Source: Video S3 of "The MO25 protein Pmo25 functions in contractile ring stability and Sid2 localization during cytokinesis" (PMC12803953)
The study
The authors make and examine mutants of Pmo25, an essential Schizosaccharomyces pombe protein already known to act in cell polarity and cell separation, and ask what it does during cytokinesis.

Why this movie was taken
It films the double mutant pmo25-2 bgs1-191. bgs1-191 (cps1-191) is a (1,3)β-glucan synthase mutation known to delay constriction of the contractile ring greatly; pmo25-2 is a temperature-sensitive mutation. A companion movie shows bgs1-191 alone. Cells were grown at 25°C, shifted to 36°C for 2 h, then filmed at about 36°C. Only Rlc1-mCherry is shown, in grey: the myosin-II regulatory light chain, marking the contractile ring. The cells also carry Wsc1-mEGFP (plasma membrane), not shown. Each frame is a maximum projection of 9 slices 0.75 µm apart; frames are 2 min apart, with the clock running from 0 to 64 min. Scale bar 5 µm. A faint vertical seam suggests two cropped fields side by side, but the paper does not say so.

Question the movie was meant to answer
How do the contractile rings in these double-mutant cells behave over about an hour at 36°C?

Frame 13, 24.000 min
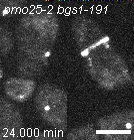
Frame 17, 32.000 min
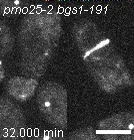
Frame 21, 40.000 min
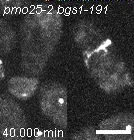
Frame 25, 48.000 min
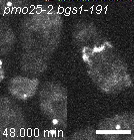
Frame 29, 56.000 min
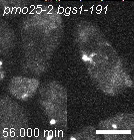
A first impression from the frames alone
The ring comes apart, re-bridges to full width, then loses the opposite arc. Frames: one half is only dim strands at frame 20, a gap separates it from the dense mass at frame 22, a continuous bar spans the cell again at frame 24, only a faint bridge remains at frame 25, and the opposite edge is nearly empty at frame 26. A purely mechanical snap would not be expected to re-bridge in about 4 min. Inference: actin not seen with Rlc1 may persist across the gap so that myosin clusters recapture each other, or new filaments may be made. The edge that kept the myosin at frame 22 is the one that loses it, so current myosin density did not predict which side held.

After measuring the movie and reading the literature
One breaking yeast division ring briefly re-bridges
In one yeast cell, the myosin ring used for division opened near one edge, was spanned again by visible myosin within 2-4 minutes, then lost the opposite edge and shrank to a clump on the side that had first come apart.

What decides the mechanism cannot be tested here. There is no actin marker, no face-on view, and the brightest myosin is clipped. What follows concerns visible myosin in one ring, 1 of the 2 double-mutant rings in the movie.

The ring is seen edge-on as a bar. From frame 19 its left end frays, and by frame 22 dense myosin lies on the right with dim strands on the left cortex. Edge-to-edge continuity falls from 134 to 74 and 82 at frames 22-23, rises to 134 and 116 at frames 24-25, and returns to 74 at frame 26. Matched cytoplasm gives 60-80. Changing smoothing, box or axis hardly alters this. Frame 23 may keep a very faint link. Between frames 22 and 26 the left third rises from 2236 to 9200 units and the right third empties. The description is confirmed, within one projection.

My first control was circular and is withdrawn. Redone, two bgs1-191 rings stayed at 114 or above in all 44 frames, and a third at 110 or above in the frames checked where it was not hidden. That third ring did thin, send out a strand and refill. Local thinning and refilling is therefore not peculiar to the double mutant; opening was seen only there.

Why the gap was spanned is open. I slightly favour existing material rejoining strands left on the cortex. Against this, the left gain at frame 24 is over twice the loss elsewhere, and the total rise is larger than any in frames 9-19. New myosin is a close rival, though clipping may inflate the rise. The later leftward shift of the centroid fits a shortening bundle but also fits loss on the right, because total signal falls by about 40%. A persistent actin span, as the first reader proposed, is untested. That density failed to predict the surviving side rests on this one ring; the other collapsed one way.

The paper reports ring disruption in about 55% of double-mutant rings (n = 16) and none of 64 controls. Fig 1D samples every 10 min, and Fig S1 shows nuclei, septa and growth only. I found no mention of re-bridging in the passages read. Broken rings that mend after osmotic shock, and myosin gaps that close in ain1-deletion cells, are the nearest known cases. What remains is a fast, failed repair followed by loss of the opposite edge, seen once. It is a modest lead. Unclipped, face-on imaging with an actin marker every few seconds, counted over many rings of both strains, would test it.

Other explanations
1. New myosin or new filaments refill the left edge: about 35%. For: the left gain and the total rise are the largest steps seen. Against: no measured fall in cytoplasm, though a small fall could go unseen; saturated pixels dropped from 17 to 11 in that step, so clipped signal becoming measurable could mimic a rise. It may act together with the preferred reading.

2. The ring never opened but tilted, or material moved within or out of the projection: about 15%. For: one edge-on view, strands leave the ring plane. Against: projection over about 6 µm depth, search box wider than the ring, steady reference dots and cytoplasm, irreversible loss of the right edge. Not testable without face-on images.

3. Noise, drift or display artefact: about 5%. Against: result stable to smoothing, box width and axis position; adjacent frames 134 against 74.

4. A very faint myosin link persisted throughout. Frame 23 (80-86) is slightly above its null of 74, frame 22 (74 against 70) is not clearly above it. This is compatible with readings 1 and the preferred one, and would make the event severe thinning and not a true gap.

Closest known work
Nearest, passages read:
- PMC3419747: osmotic shock breaks rings in fission yeast; two cfh3-deletion cells shown had asymmetric or broken rings at 5 min that behaved normally by 25 min. Damage is worse in bgs1/cps1-191. Same: broken rings mend. Differs: stress and adaptation, Cdc15 marker, lasting recovery.
- PMC11433389: ain1-deletion rings with severe Myo2 clumps and large gaps; clumping lasts about 20 min and ends before constriction. Same: myosin gaps close. Differs: assembly stage, ring survives.

Further, passages read:
- PMC4489101: cps1-191 rings look fragmented with Rlc1 strands; loss of Pxl1 with Bgs1 gives disassembly. No re-bridging in what I read.
- PMC5584170: S. japonicus ghost rings cluster myosin and break.
- PMC5068959: ring repair or re-establishment under low-dose latrunculin.
- PMC12132425: preprint of the source, same claims.
- PMC7511234: opened, nothing relevant found.

Left as new: the 2-4 min time scale, the repair failing, and loss of the opposite edge, in one ring. Laser-severing papers were searched for but none was found to open, so absence from print is not shown.

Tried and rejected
- Control continuity in a check: circular (rings segmented above 110), withdrawn and replaced.
- Automatic axis for the third control ring: gave false gaps at frames 35, 36, 39, and a masked end at 2-3; rejected after inspection.
- Fixed-line kymograph: invalid for early frames because of drift.
- Fixed-axis minimum: false gaps at the axis ends.
- Myosin budget: inconclusive; what can be measured leans toward added myosin.
- Centroid as evidence of bundle transport: rejected as proof, because selective loss gives the same shift.
- Earlier statement that the left third lost and regained density at frames 12-15: wrong; the thin spot lay near the left-middle boundary, and the middle third fell and recovered.
- Left-ring extent: caught neighbouring objects; that collapse is judged by eye only.
- "Myosin density did not predict the surviving side": true for one ring, no general claim.

